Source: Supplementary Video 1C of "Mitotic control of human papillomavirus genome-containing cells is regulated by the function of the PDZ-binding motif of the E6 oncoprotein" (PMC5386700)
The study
The authors put whole HPV18 genomes into primary human foreskin keratinocytes, either wild type or a mutant (E6ΔPDZ) whose E6 protein lacks its last four amino acids, the PDZ-binding motif, and compare how the cells divide.

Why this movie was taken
It is one of four example movies, two per genome, from live imaging of unsynchronised monolayer cultures. By its letter, this colony carries the wild type HPV18 genome; the donor is not stated. Phase contrast, one panel, no fluorescent marker. Colonies grow on plastic among γ-irradiated J2-3T3 mouse fibroblast feeder cells. According to the legend, a red circle identifies the dividing cell of interest. Images were taken every 7 min over 16 h with a 10x objective; the exact span of this clip and its scale are not given.

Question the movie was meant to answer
How does a cell in this colony go through mitosis: how long does it take, with what polarity, and how are the condensed chromosomes and daughter cells separated?

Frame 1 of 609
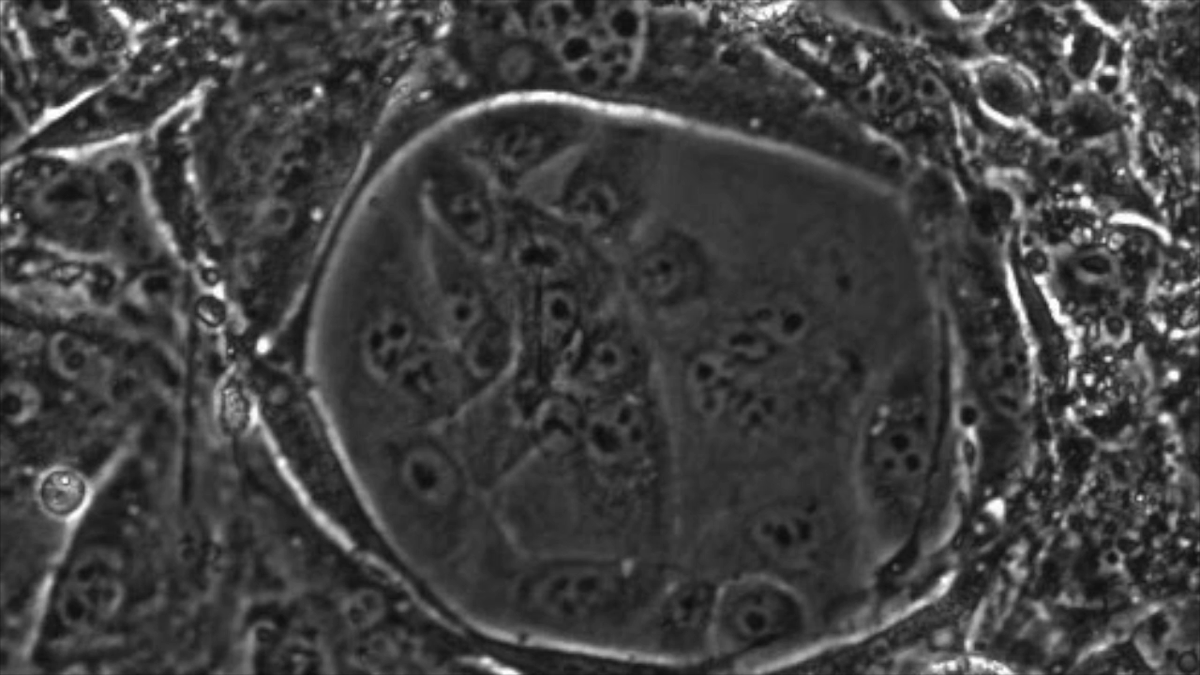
A colony of keratinocytes is growing as a cohesive epithelial island, its smooth taut margin pressed against the surrounding cells, which are probably mostly irradiated J2-3T3 fibroblasts. These feeders cannot divide but supply factors and matrix that support keratinocyte growth. By the file letter, this colony carries wild type HPV18, which replicates its genome in dividing cells. In other work, E6 helps degrade p53, and its C-terminal PDZ-binding motif engages polarity scaffolds such as Dlg and Scribble, proteins that can influence junctions and spindle orientation. This movie asks how a cell that keeps the motif divides: how long mitosis takes, along which axis, and how cleanly chromosomes and daughters separate. One movie cannot show the motif's role; that needs the mutant.

Most colony cells are in interphase: they lie flat and spread, with pale nuclei holding one or several dark nucleoli, structures that disassemble as a cell enters mitosis. Nuclei crowd together in places while broad thin cytoplasm covers the rest. One cell at the colony's lower edge has a sharper, more rounded outline, but it still shows a nucleus and nucleolus, so mitotic entry is only a possibility. I see no clear metaphase plate or cleavage furrow, and no circle yet marks the cell of interest. The small refractile round cell outside the colony may be dying or detached rather than mitotic.

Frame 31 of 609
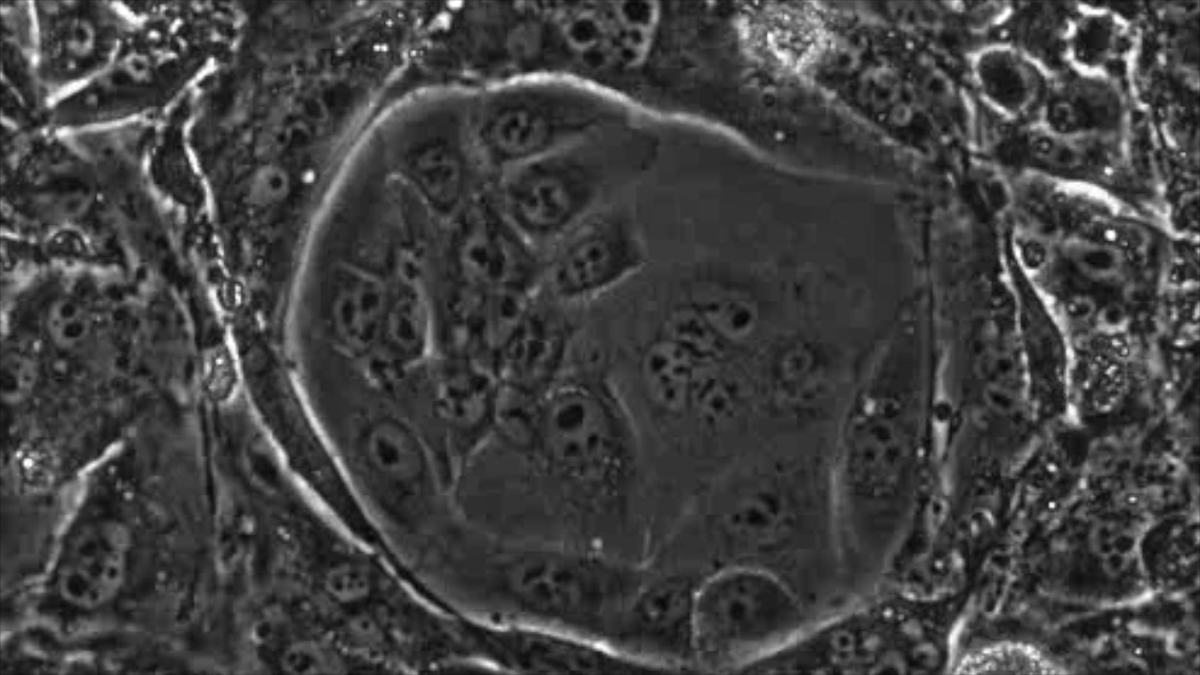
The keratinocytes are rearranging within a colony that stays cohesive. Along the side nearest the long feeder seam, the margin pushes slowly outward and narrows the gap to its neighbour, while the once straight upper margin becomes gently dented. Spreading probably reflects actin-driven protrusion with cell junctions intact, and the dent could be local retraction or pressure from the cells outside.

Inside, crowded cells on the leading side shift and their borders sharpen. In the broad thin region, a compact dark patch without a clear nuclear outline gives way, late in the interval, to a pale round nucleus with nucleoli. That could be chromosomes decondensing and a nucleus re-forming, but I saw no rounding, plate separation or furrow, so a nucleus moving into focus is as likely.

The cell at the lower edge stays domed and keeps its nucleus, so it has not divided. Outside, the small round cell fades from view, while a larger one above the colony turns bright and granular, probably a dying or detaching feeder.

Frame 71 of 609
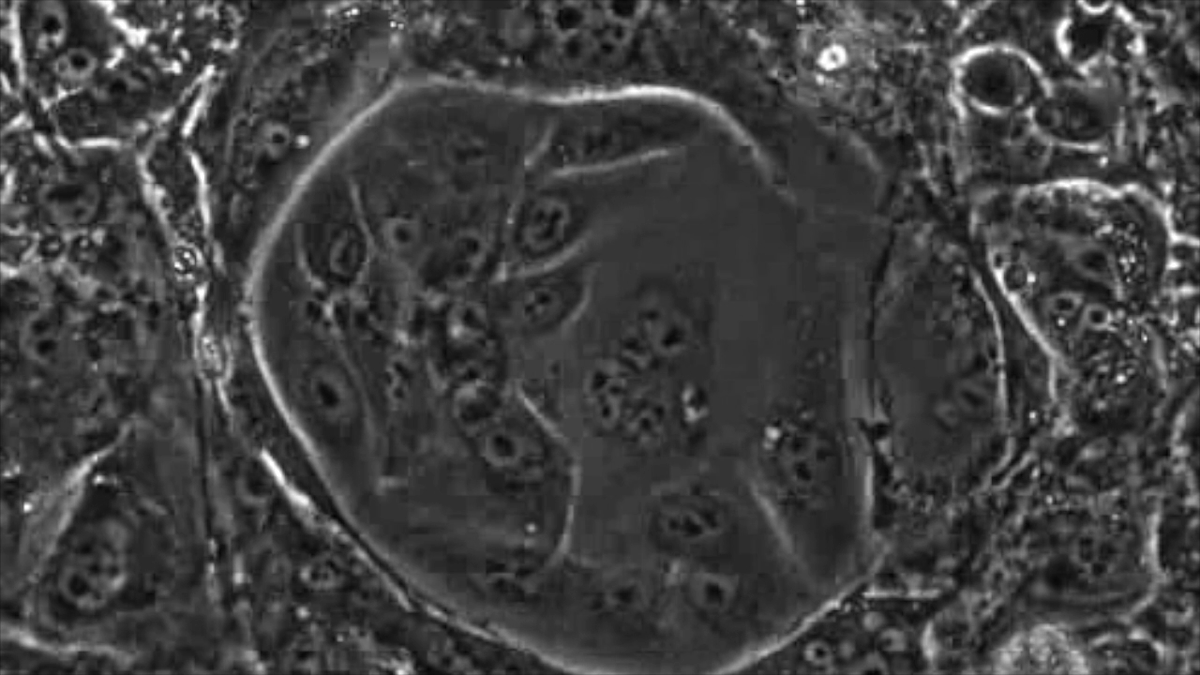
The colony is now migrating as a sheet rather than simply spreading: its leading side keeps advancing on the feeder seam while the opposite side draws back, and a flat cell there spreads in the vacated space. The dented upper margin bulges smoothly outward again, so the dent was temporary. Junctions probably pass actomyosin tension across the sheet; inside it, cells slide and their borders reshape while the margin stays unbroken.

The domed cell at the lower edge flattens partway through and keeps its nucleus, so its rounding was not mitosis.

In the broad thin region, the pale nucleus noted earlier fades, and a small, compact refractile body appears near its place, then drifts toward the neighbouring nuclear cluster. This could be a nucleus collapsing in cell death or condensing for mitosis; its small size and the lack of rounding or a separating plate make death or debris more likely.

Above the colony, the granular cell shrinks to a bright remnant, supporting death.

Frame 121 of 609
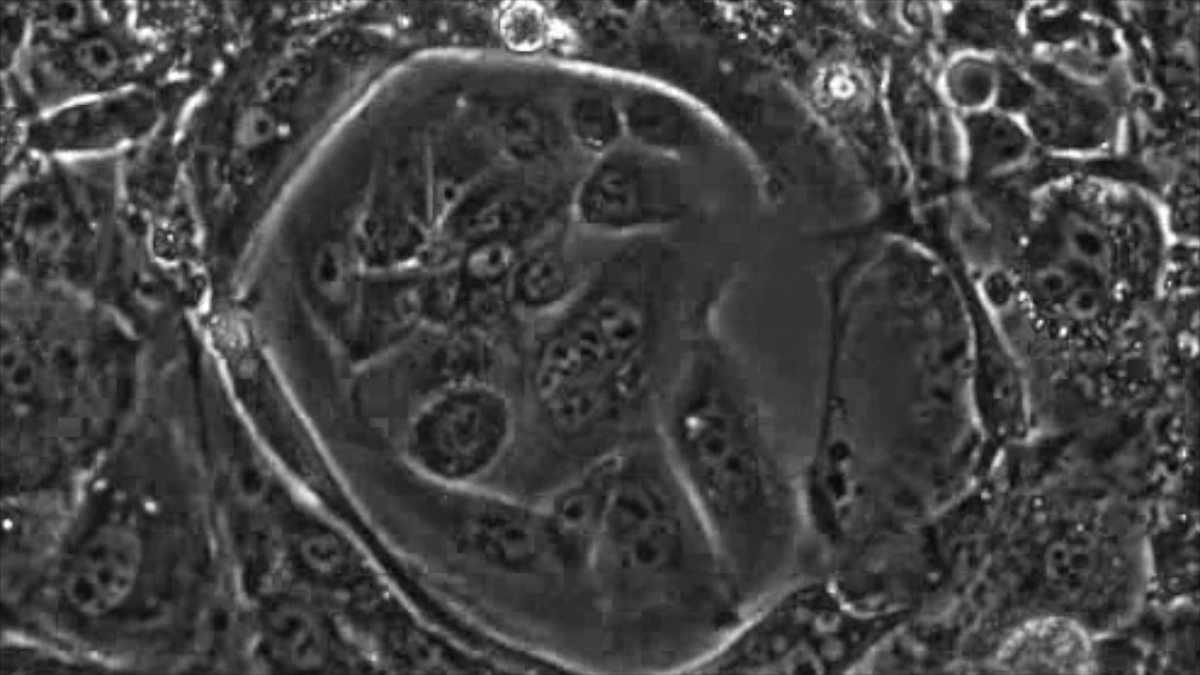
Three keratinocytes divide almost together. At the upper margin, a flat, elongated cell loses its nucleoli, draws in its edges and bulges the colony edge outward, then pinches into two bright-rimmed daughters lying along the margin. Rounding probably reflects cortical actomyosin tension and osmotic pressure that make room for the spindle. From the last visible nucleoli to separation takes three to four picture steps, roughly 20 to 30 min if each step is the stated 7 min.

Near the leading side, a smaller cell loses its nucleus, stays round for about three pictures, then a straight bright border splits it into two daughters that flatten among their neighbours, on a similar schedule.

Deeper in, a larger cell pulls in its corners, becomes a highly refractile sphere, lengthens, and is cut by a bright border into two lobes, about 35 to 40 min after its nucleus was last visible. The lobe toward the crowded cluster flattens quickly; its bulkier sister stays domed and regains a mottled nucleus. Whether they received equal volume is uncertain.

All three pairs stay in the monolayer. Chromosomes are too poorly resolved to judge their segregation, and no circle marks these cells.

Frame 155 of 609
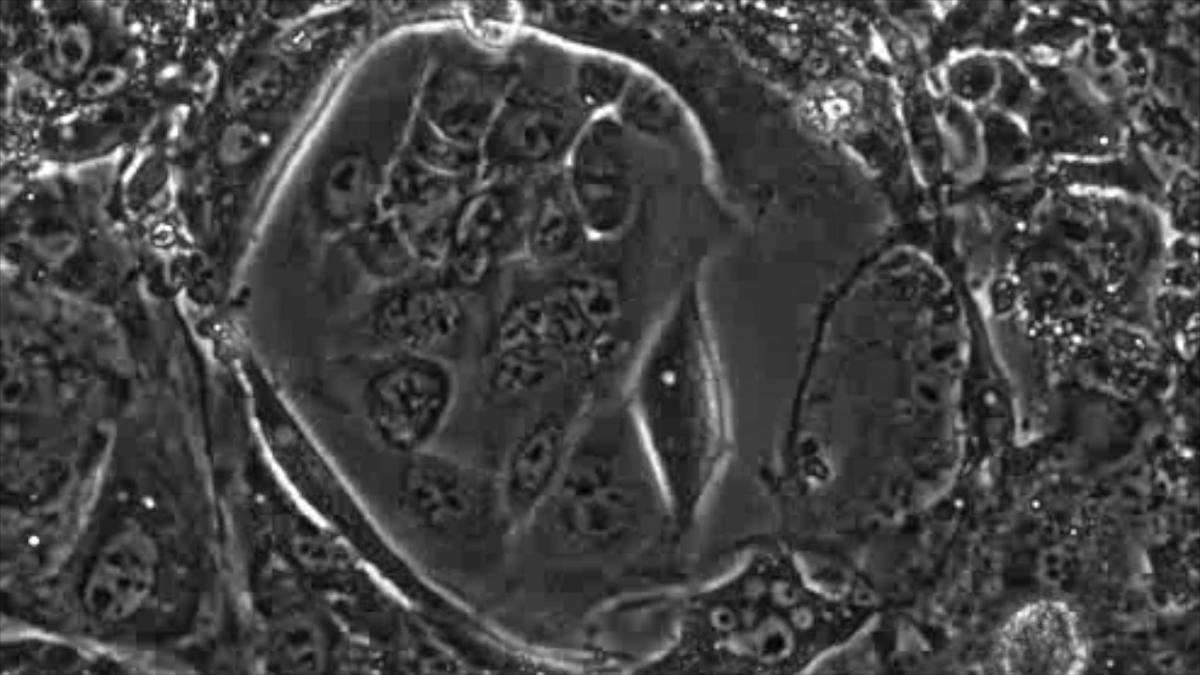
A second keratinocyte, just beneath the daughters at the upper margin, enters mitosis and reaches anaphase very fast. It still has a nucleus with dark nucleolus-like bodies; one picture later these are gone and its borders tighten, and in the next it is an oval cell with two parallel dark bands across its middle. These are almost certainly separating sister chromatids, pulled apart along the cell's long axis, within the monolayer. I see no lagging chromatin between them, though this resolution could miss it, and no furrow yet. If steps are 7 min, nuclear breakdown to anaphase took under about 15 min.

In the crowded cluster, another cell rounds and shows faint bands, then a bright border appears beside a compact dark lobe. It has probably divided, but its other daughter is lost among neighbours.

The bulkier daughter of the deeper cell settles as its bright rim fades and its mottled nucleus sharpens, while its sister next to it spreads and regains several nucleolus-like bodies, so both have re-formed nuclei. On the receding side, a flat cell narrows to a spindle shape and its nucleoli fade, suggesting retraction or early mitotic rounding.

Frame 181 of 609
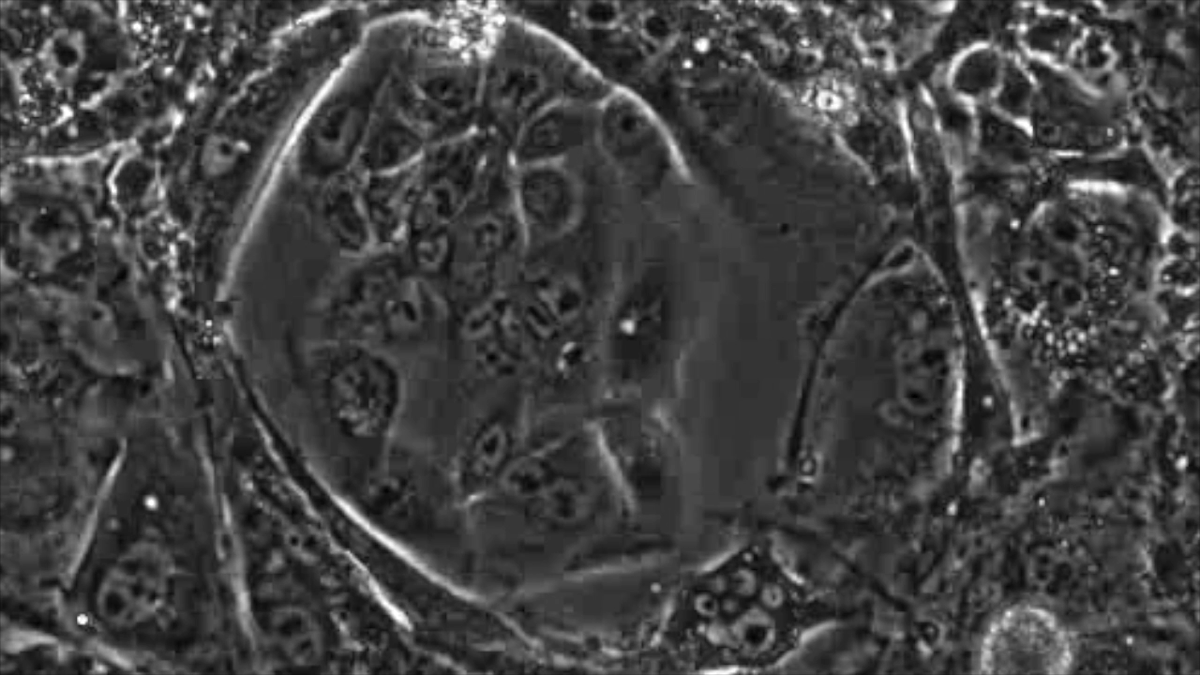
Two keratinocytes complete cytokinesis. The anaphase cell near the upper margin splits across its middle, and a straight new border lies between the former chromatid bands, about four picture steps after its nucleus was last visible. Its daughters match roughly in size and stay in contact; the lower one regains a pale nucleus with nucleolus-like bodies, so its nucleus has probably re-formed.

The spindle-shaped cell on the receding side was indeed in mitosis, not just retracting. It pinches sharply at mid-length, probably through an actomyosin ring, into two daughters aligned along the parent's long axis and the colony margin. Their bright edges then fade as they flatten and respread. I cannot resolve their chromosomes. Both divisions keep the daughters in the monolayer.

Each picture is held for five frames, so one step is probably the stated 7 min interval, and the abrupt anaphase reflects sparse sampling. Furrowing fits within roughly one interval, and flattening takes about two.

At the colony's top edge, a round refractile cell breaks into bright granules, probably dying.

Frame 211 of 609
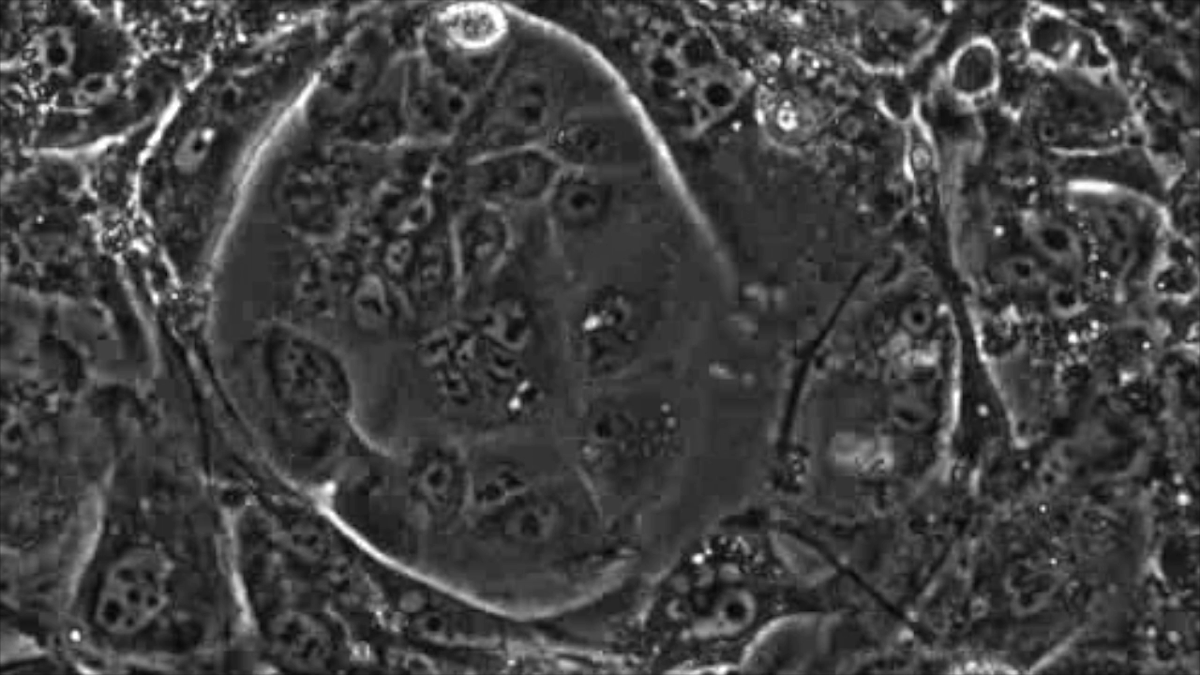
Keratinocytes inside the colony stream toward the leading side faster than its margin advances, so cells pack behind that edge while the lower margin fills out into a smooth curve. Probably they crawl cooperatively, with the surrounding feeders resisting at the front. The daughter with the mottled nucleus moves with this flow and stays in interphase.

Between it and the margin, a neighbour's nucleus gives way to a compact dark bar in a pale surround, most likely a metaphase plate seen edge-on. The bar lies roughly across the direction of the margin and persists for two pictures, about 7 to 14 min. One step later the bar is gone and the colony edge is pinched inward at a bright point beside its former place, as expected if a furrow is closing there. The division is therefore probable, with daughters along the margin, but I do not yet see two separate cells.

On the receding side, two flat cells, probably the recent daughters, regain speckled nuclei with dark nucleolus-like bodies, suggesting that both have re-formed nuclei and entered interphase.

At the top edge, the granular debris gives way to one rounded refractile cell. A shrinking dying cell fits best, but a rounded mitotic cell beneath the debris remains possible.

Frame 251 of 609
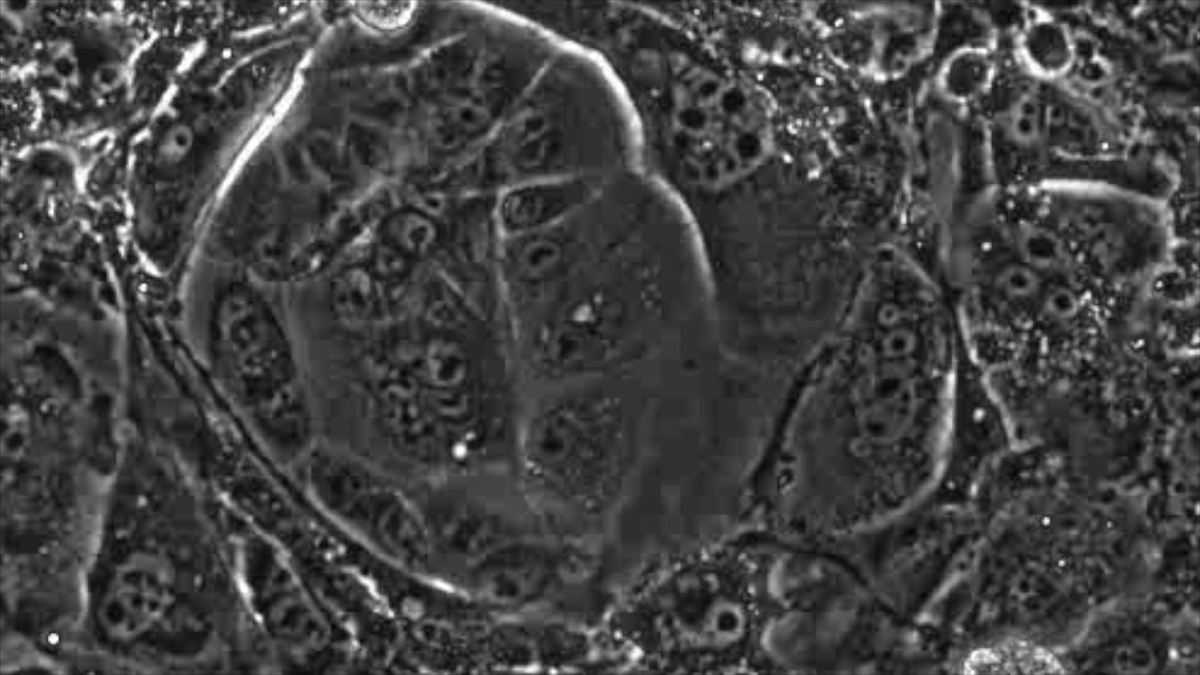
The keratinocyte sheet keeps creeping toward its leading side while more of its cells divide. Beneath the top edge, a cell loses its nucleus, rounds for about two pictures, and is then split by a thick bright border into two side-by-side lobes, which flatten within the next step. This is a division in the plane of the sheet; rounding to separation takes about 14 min at 7 min per step. Its chromosomes are not resolved.

Near the lower margin, where the dark bar was, a compact dark body beside the pinch point brightens into a pale nucleus with a nucleolus-like body. One daughter has therefore probably re-formed its nucleus, but I cannot identify its sister.

The daughter with the mottled nucleus narrows into an ellipse lying nearly parallel to the margin and keeps its nucleolus-like bodies. Along the lower margin, cells also stretch out beside the feeder seam. Crowding against resistant feeders probably shapes both.

On the receding side, the smooth edge folds late in the interval into a notch where an internal cell border meets it. The junction is probably pulling inward while the cells on either side bulge. The refractile cell at the top edge stays round and granular without dividing, which favours a dying cell.

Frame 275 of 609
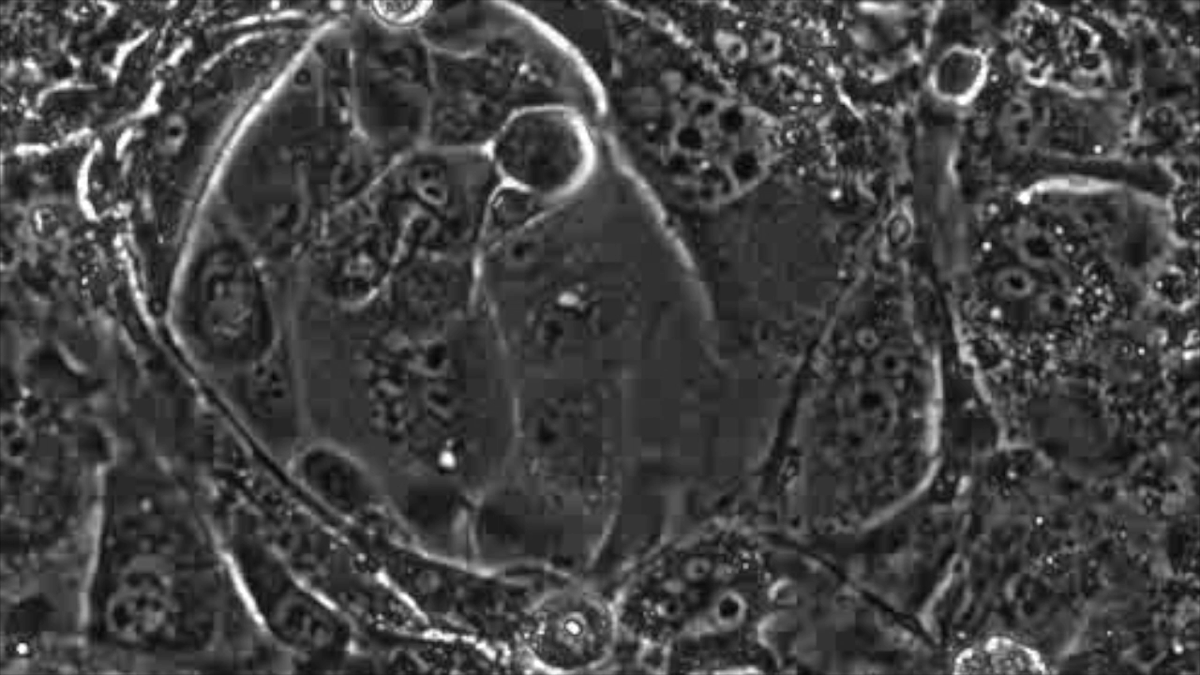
One keratinocyte finishes dividing while another enters mitosis. Just inside the lower margin, two short parallel dark bars appear, almost certainly sister chromatids in anaphase. One step later the cell pinches between two dark lobes, and then a straight bright border separates the daughters. They lie side by side along the margin, so this division also stays within the monolayer. I see no chromatin bridge, though one could be missed at this resolution. Anaphase to a new border takes about two steps, roughly 14 min if each is a 7 min interval.

Beside the notch on the receding side, a flat cell loses its visible nucleus and rounds into a bright-rimmed sphere over about four steps. Its tapered corners stay connected to neighbours whose borders are pulled taut, suggesting that junctions persist while cortical tension rises. Early retraction of this cell may therefore have helped form the notch. No plate is resolved yet.

Outside the lower margin, a round refractile cell appears and then dims; it is probably a detaching or dying cell.

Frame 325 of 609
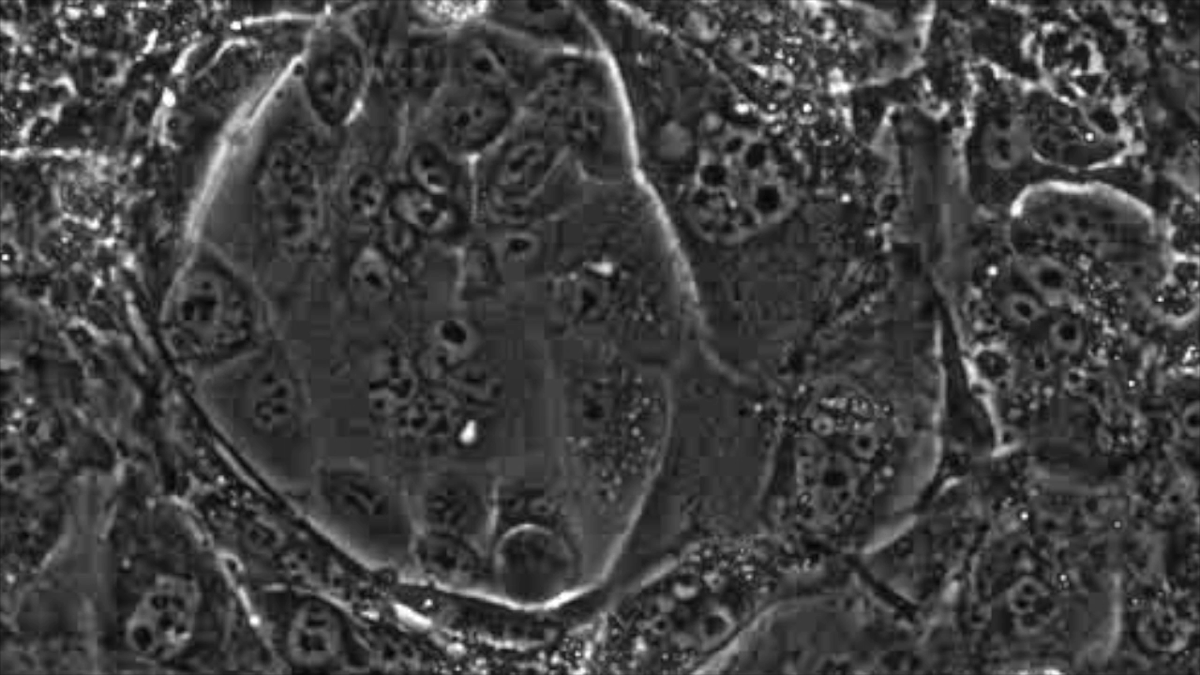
The rounded keratinocyte beside the notch divides. It stays spherical for the first step or two, then dark masses appear toward opposite ends and it becomes two touching lobes: a bright-rimmed dark one beside the margin and a flatter, mottled one toward the top of the colony. First rounding to separation took about six picture steps, roughly 40 min. Both lobes sink into the sheet within another two or three steps, as expected when cortical tension falls at mitotic exit, and the daughter nearer the lower side regains a nucleus with elongated nucleolus-like bodies. I resolve no plate, so segregation cannot be judged.

Near the lower margin, the recent daughters remain adjacent and flatten. Late on, another cell rounds just below them under a smooth bright arc and shows no clear nucleoli, so it may be entering mitosis.

The colony now expands along its lower edge and formerly receding side, so its earlier directional migration has weakened. A flat cell there broadens and becomes more granular. A neighbouring feeder's taut border abruptly disappears as the cell respreads, probably because an adhesion released. The mottled-nucleus cell widens again, still in interphase.

